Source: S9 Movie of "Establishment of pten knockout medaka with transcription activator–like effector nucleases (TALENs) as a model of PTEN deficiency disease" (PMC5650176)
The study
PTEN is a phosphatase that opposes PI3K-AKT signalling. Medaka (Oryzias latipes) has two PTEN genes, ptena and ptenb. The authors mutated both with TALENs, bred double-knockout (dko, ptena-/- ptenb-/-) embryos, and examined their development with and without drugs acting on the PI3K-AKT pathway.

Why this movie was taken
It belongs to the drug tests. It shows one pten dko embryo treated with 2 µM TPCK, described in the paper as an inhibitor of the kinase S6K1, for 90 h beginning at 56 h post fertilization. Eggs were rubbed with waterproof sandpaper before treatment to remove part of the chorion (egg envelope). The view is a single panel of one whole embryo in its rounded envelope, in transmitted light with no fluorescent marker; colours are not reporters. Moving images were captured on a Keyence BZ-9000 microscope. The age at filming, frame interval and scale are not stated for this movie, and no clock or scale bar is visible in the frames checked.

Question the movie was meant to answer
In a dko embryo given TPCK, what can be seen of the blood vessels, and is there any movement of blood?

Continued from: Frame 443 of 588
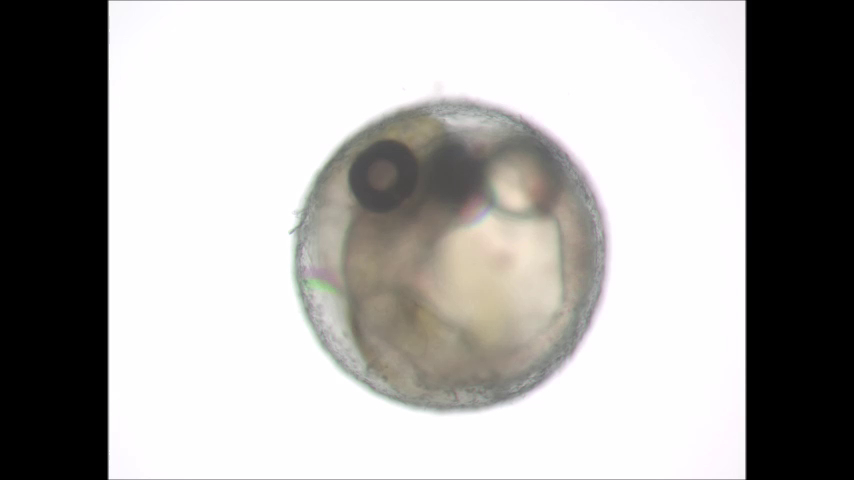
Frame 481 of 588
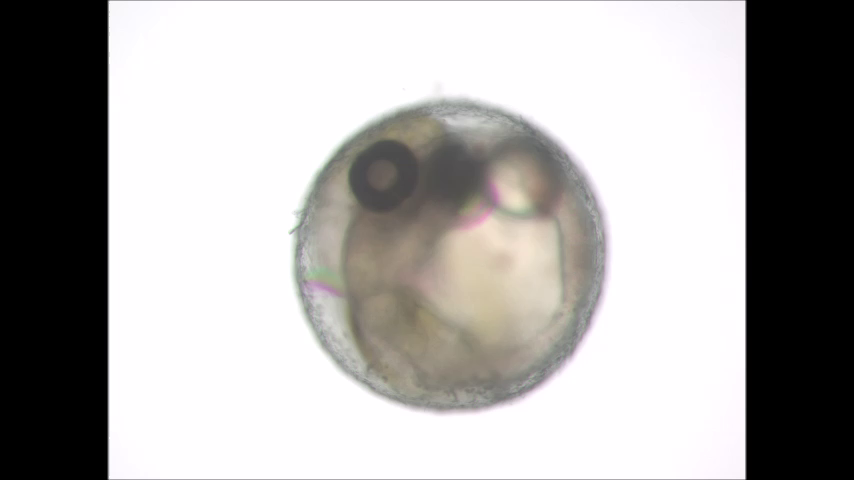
The heart goes through about two beats. Its wall is out against the yolk at frame 451, partly in at 459, fully out at 467 and drawn in at 475. The full pouch in the pictures at 475 and 481 is left from the exposure of 467; the two are one held picture and show no pause. The droplet's near rim darkens at 451 and 467 and brightens at 475, once more as though pressed by a filling chamber.

The pectoral fin is partly raised at 459, slim at 467 and arched at 475, so it continues to stroke. The pink blush between trunk and yolk keeps a similar tint while the near fin changes, but each tint combines three moments and the opposite fin need not move exactly in step, so this is no evidence for stationary blood.

The patch beside the droplet and the spot over the yolk show no transport. The band along the far yolk edge still carries changing grains, somewhat weaker here but nearly twice the variation of the neighbouring yolk, consistent with blood cells moving along a vessel.

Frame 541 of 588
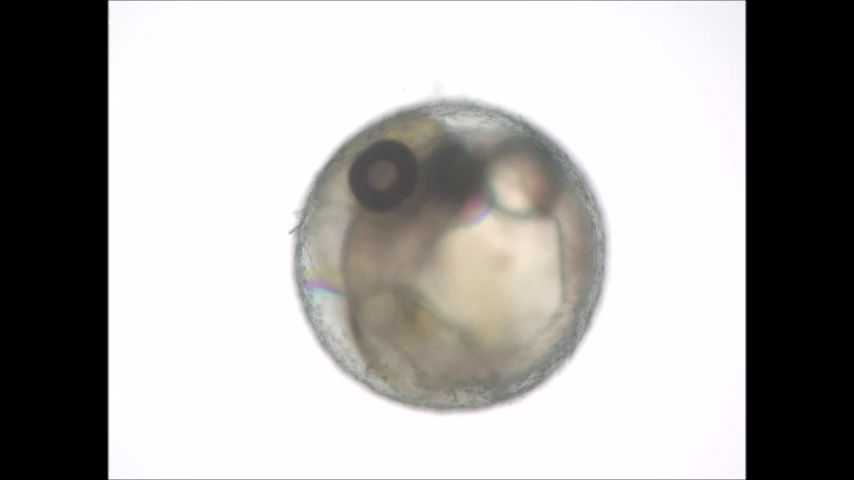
The heart makes about three beats in this interval. Its wall is moving out at frame 483, strongly drawn in at 491, partly out at 500, fully out at 508, in at 516, out at 524, in at 532 and midway out at 540. The apparent long rest close to the head from 491 to 511 is a picture that still holds the deep contraction of 491. The droplet's near rim changes in step, as if a filled chamber presses on it.

The pectoral fin is a slim slope from 483 through 508 while the wall moves in and out, arches at 516, is low at 524, raised at 532 and slim at 540. The heart therefore keeps its beat with the fin at rest or in motion. The pink blush between trunk and yolk disappears as the fin slows and faintly returns at 531, so it is probably mostly motion of the paired fin.

The patch beside the droplet and the spot over the yolk stay fixed. Along the far yolk edge the grains change at all eight exposures, well above the neighbouring yolk, as blood cells moving in a vessel would.

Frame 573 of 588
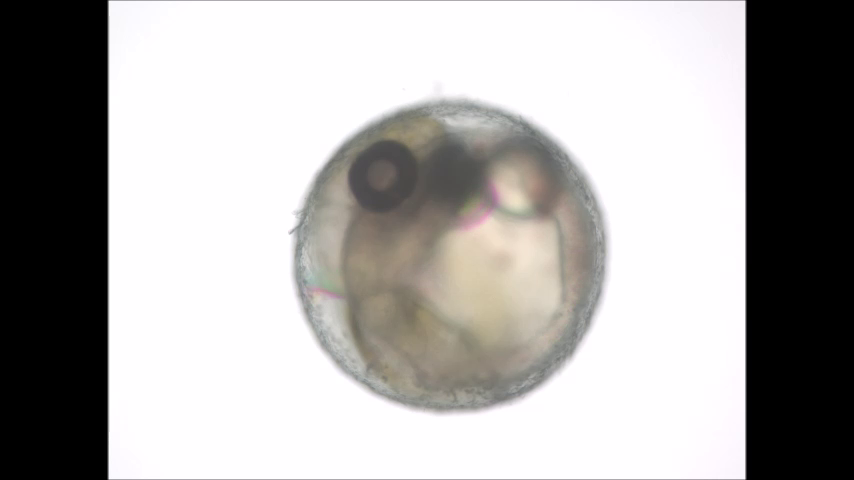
The heart is still beating at an unchanged rate. Its wall is out against the yolk at frame 548, nearer the middle at 556, fully out at 564 and drawn in at 572. The full pouch visible at 573 belongs to the exposure of 564, so the newest phase is contraction rather than filling. The droplet's near rim darkens with the full chamber and brightens at 572.

The pectoral fin is raised at 548, then lies as a slim slope at 556, 564 and 572 while the heart completes a beat, which again points to separate muscles.

Tint inside the chamber changes with wall motion and cannot identify blood. The patch beside the droplet and the spot over the yolk stay fixed. The band along the far yolk edge still flickers with cell-sized grains at every exposure, as it has since early in the movie, while the yolk beside it stays quiet. This dko embryo therefore has a working heart and probably moving blood in at least one vessel. Without an untreated dko embryo filmed beside it, how much of this TPCK caused cannot be judged.

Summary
A fish embryo's heart drives blood through endothelial tubes along the body and over the yolk. In pten dko embryos, PI3K-AKT signalling should be overactive, and TPCK was given to damp it near S6K1. This embryo had a pigmented eye and a body curled over its yolk, and it showed no visible growth over the movie. With no clock, times are frame numbers. Each picture is held for about eight frames and renews one colour at a time, so a single picture mixes three moments.

The heart, beneath the head, beat steadily throughout. A beat about every 19 to 20 frames fits its wall position, roughly 30 beats in the movie, though a faster rate is possible at this spacing of exposures. The wall was, for example, out at 427, in at 435, out at 451 and 467, and in at 475. A probable pectoral fin made irregular strokes (54, 78, 297, 443) and rested at 313–354 and 402–435 while the heart went on. A curved band along the far edge of the yolk flickered with cell-sized grains at every exposure. The reddish patch beside the oil droplet and the spot over the yolk stayed fixed.

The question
Yes, probably: blood moves in at least one vessel. In the pinkish band between the far yolk edge and the chorion, small light and dark grains are rearranged at each exposure, two to three times as strongly as the neighbouring yolk changes. This continues when the egg is steady and when the visible fin rests. Another dko embryo of the study, in which blood flow was reported, shows the same kind of flicker along its vessels, while the other TPCK-treated embryo, reported to lack a Cuvierian duct, shows no such band. The vessel could be a vein over the yolk or one in the curled tail; the view does not settle which. A small reddish spot between the second eye and the droplet also varies in time with the heart.

Speed and direction cannot be read, because the grains change too much between exposures. Much of the embryo is out of focus, so I cannot say how complete the vessels are. One treated embryo without a matched untreated dko control cannot show what TPCK did.

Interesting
1. The heart and the far-side band suggest working, perhaps partial, circulation in an embryo without pten. I am fairly sure of the beating and moderately sure that the grains are blood cells rather than debris in the fluid around the embryo. High-speed imaging with labelled endothelium and red cells, in treated and untreated dko siblings, would show the vessel, the flow direction and the drug's effect.

2. The reddish patch beside the droplet stays fixed while grains move elsewhere. It could be pooled or leaked blood outside the flowing path, or pigment cells. Confidence is low. Haemoglobin staining, plus an endothelial reporter to show whether it lies inside a vessel, would test this.

3. The probable fin moves and rests independently of the heart, suggesting that its motor nerves and muscle function. In larval zebrafish, fin strokes stir fluid near the skin and appear to serve respiration (PMC4097112); a similar role inside the chorion is a guess. High-speed imaging in wild-type, dko and treated embryos, while varying oxygen, would test whether stroke rate rises when oxygen falls.

